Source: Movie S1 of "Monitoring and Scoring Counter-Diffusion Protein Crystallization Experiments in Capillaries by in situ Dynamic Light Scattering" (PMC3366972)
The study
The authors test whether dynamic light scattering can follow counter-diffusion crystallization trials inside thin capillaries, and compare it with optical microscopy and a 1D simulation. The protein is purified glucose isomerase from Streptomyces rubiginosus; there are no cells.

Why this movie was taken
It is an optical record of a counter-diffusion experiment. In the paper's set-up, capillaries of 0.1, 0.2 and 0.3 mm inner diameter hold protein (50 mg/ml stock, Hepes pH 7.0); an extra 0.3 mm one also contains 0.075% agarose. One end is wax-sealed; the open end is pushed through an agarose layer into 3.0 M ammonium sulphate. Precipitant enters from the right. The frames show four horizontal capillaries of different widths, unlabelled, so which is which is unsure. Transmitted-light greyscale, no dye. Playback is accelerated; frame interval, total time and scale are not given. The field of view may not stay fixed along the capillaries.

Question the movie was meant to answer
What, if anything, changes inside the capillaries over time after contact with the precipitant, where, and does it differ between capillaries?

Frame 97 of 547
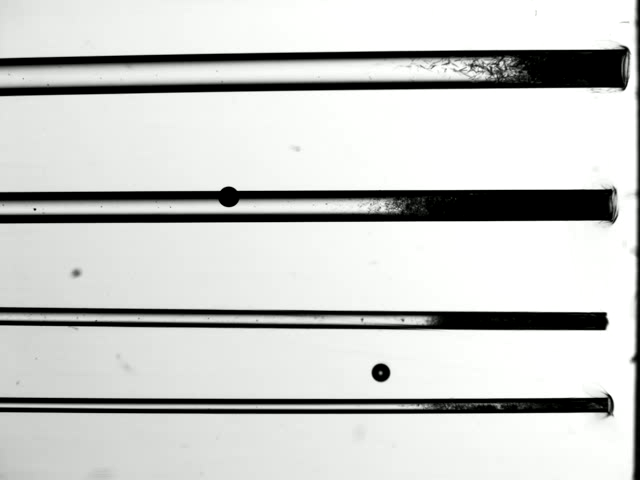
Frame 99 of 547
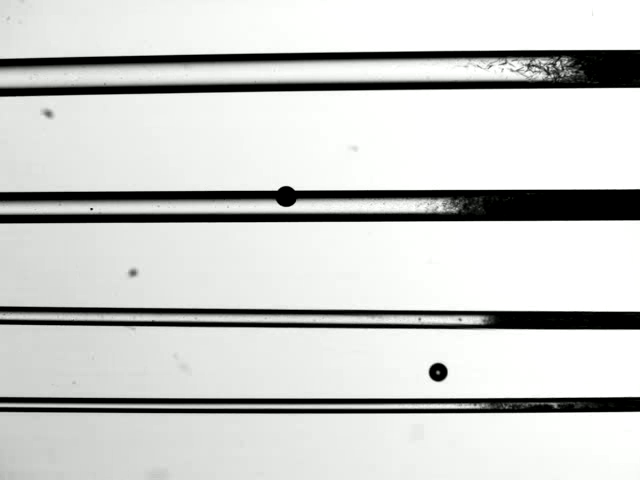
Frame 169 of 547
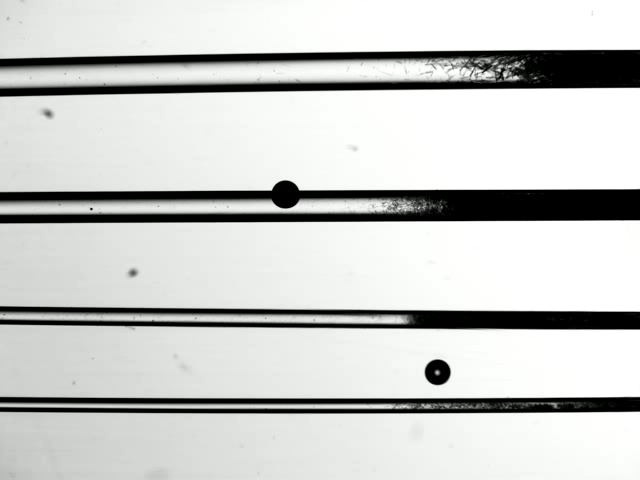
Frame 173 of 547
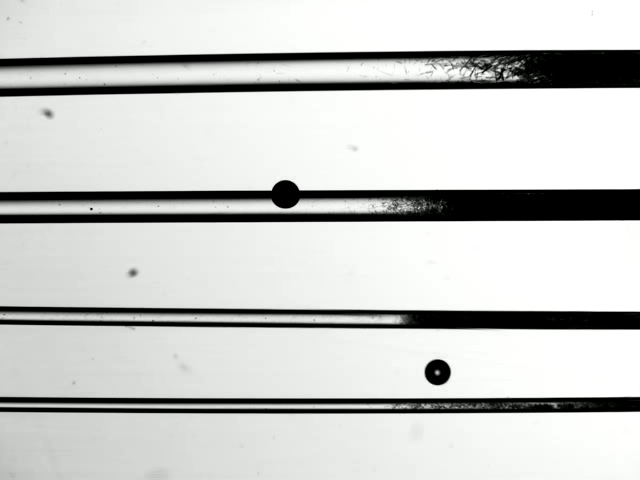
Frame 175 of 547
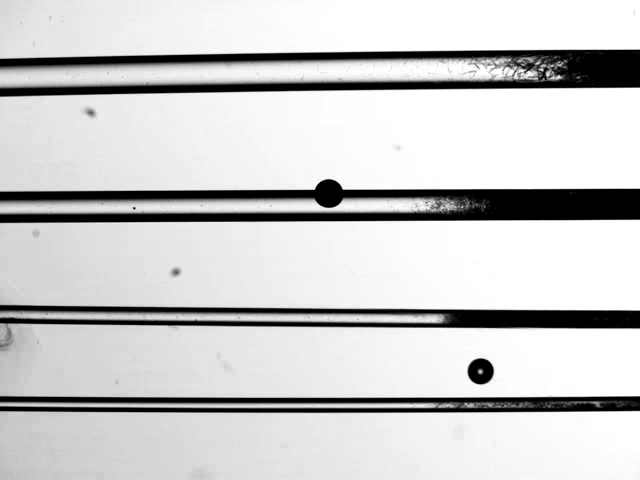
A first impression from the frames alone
The compact front runs at near-constant speed, then switches to a diffusion-like slowdown. Seen: rough contact-sheet readings put the front about 100 thumbnail pixels from the mouth at frame 97, 230 at 317 and 300 at 547. From 97 to about 300 the advance per frame is nearly constant. After that, distance squared is roughly proportional to frame number. Established: a front fed by one-dimensional salt diffusion into uniform protein should slow as the square root of time from the start. Inference: the long linear stretch is faster than simple diffusion from a fixed mouth. Possible causes are slow density-driven inflow, the reservoir and agarose still loading with salt, a nucleation threshold that falls as seeds spread, or uneven frame timing. The change comes as the edge turns spiky, so kinetics and texture may switch together. The notes report the slowdown but not the non-diffusive stretch before it.

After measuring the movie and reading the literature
A steady protein front abruptly halves its speed
In one of four thin tubes of protein into which salt is diffusing, the solid front advances at an almost steady pace for about 200 frames, then drops within about 20 to 30 frames to half that pace, as its edge becomes grainier; why is not known.

Four protein-filled tubes take up salt from the right. In the third, the protein becomes a dense plug with a sharp edge. The first reader thought, from thumbnails, that this edge moved at constant speed and then slowed as diffusion would. The motion is real, in one tube of four. After correcting field shifts of 57.0 and 42.9 px, the edge moves at 1.03-1.21 px per frame from about frame 84 to 283 and then at about 0.5. The break is at frame 300 (bootstrap 295-305), with speed falling to 48%. Smooth curves fit much worse (3.6-7.2 px against 1.4-1.8). Later motion fits a square root only a little better than a second line. Before frame 82 the edge was faster still, and its law cannot be settled because the moment of contact is unknown.

What speaks against a general effect: tubes 1 and 2 decline smoothly, tube 4 slows only weakly near the same time, and no second recording exists. Timestamps, scale and salt measurements are missing. A change in frame interval is unlikely because a gas bubble kept 90% of its growth rate while the front fell to 58%, but it cannot be strictly excluded. A 106-frame ripple shared with the bubble may be room temperature; removing it leaves the break, and the correlation is not significant.

The reader suggested that speed and texture switch together. Fine contrast at the edge does rise, from 14-15 before to 18-20 after, with the best single step at frame 300; a gradual trend was not ruled out. The claim that the front outruns diffusion holds only for the slope: in distance it lies behind the later diffusion curve and meets it at about frame 300.

I favour, as inference, an edge limited first by nucleation and growth and then, once it catches a salt contour, by diffusion. My rough simulations allow steeper-than-root motion but did not reproduce a sharp halving. Convection is a live alternative, shown for ammonium sulphate in wider horizontal capillaries.

The source paper plots an optical front that is also not a square root (Figure 3) but does not analyse it; Figure 1 shows no front. Constant-speed and square-root fronts are known in other systems. What is left is a solid measurement in one tube, with an open cause.

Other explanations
1. Change of frame interval at about 300: unlikely (7%). For: darkening in all four tubes is about half as fast after (ratios 0.48-0.58). Against: tubes 1 and 2 were already declining smoothly, tube 4 partly recovers, bubble ratio 0.90. Without timestamps it cannot be strictly excluded.
2. Room-temperature drift altering solubility: about 20% that it helps make the break. For: shared 106-frame period, approximate antiphase, weak slowing of tube 4 at the same time. Against: ripple is only about 2-3 px, the break survives its removal (1.05 to 0.51 px/frame), correlation p = 0.12.
3. Density-driven inflow that fades as the plug lengthens: about 15%. For: horizontal capillaries take up ammonium sulphate faster by convection (PMC10405592). Against: 1.5 mm bore there, at most 0.3 mm here. Tilt unknown; untested.
4. Reservoir or agarose still loading with salt: about 8%. Should act on all tubes and gives no sharp end; Figure 4 puts the open end in precipitant beyond the gel.
5. Threshold switching between two diffusion regimes (dense precipitate, then crystals at lower salt): about 12%. The early square-root regime it needs depends on the unknown contact time.
6. Simple square root with corrected start: rejected, rms 7.2 px.
7. Optical or segmentation artefact: 3%; three thresholds agree and edge width stays 8-10 px across the break.

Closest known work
Nearest opened: PMC3366972 (source), same system, optical front plotted in Fig. 3 without kinetic analysis; left as new is only the measured break and its coincidence with texture in one tube. PMC10405592 (opened, passages): ammonium sulphate entry into capillaries, diffusive when vertical, faster with convection when horizontal; no protein front, 1.5 mm bore. PMC3627410 (opened, passages): Toll-protein counter-diffusion with a front movie and a remark on front speed; about periodic bands, cites the square-root time law; no linear-to-root break in the passages read. PMC12919227 (opened, first part): theory for fronts with constant speed versus square-root spreading; microbial colonies. Abstract only: PMC12917817 (power-law precipitation fronts in gel), PMC12373509 (linear-in-time sharp front in DNA condensates), PMC5312762 (constant-rate type II diffusion).

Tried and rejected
Two root-of-time regimes joined by the linear stretch: withdrawn, since the early exponent runs from 0.48 to 0.90 for contact 0-20 frames before frame 1. Phase correlation for field shifts failed and was replaced by dust correlation. First kymographs missed the tilted thin lumens; redone along the fitted axis. A common slowing of all tubes hinted at a timing change, but smoother, brightness-corrected rates in tubes 1 and 2 fall smoothly. Edge tracking in tubes 1 and 2 is stepwise and partly confused by the bubble, so no exponents are claimed there. A daily temperature cycle (106 frames = 24 h) is only a suggestion. The 1D model was four rough settings with assumed length and kinetics, and did not reproduce the break.

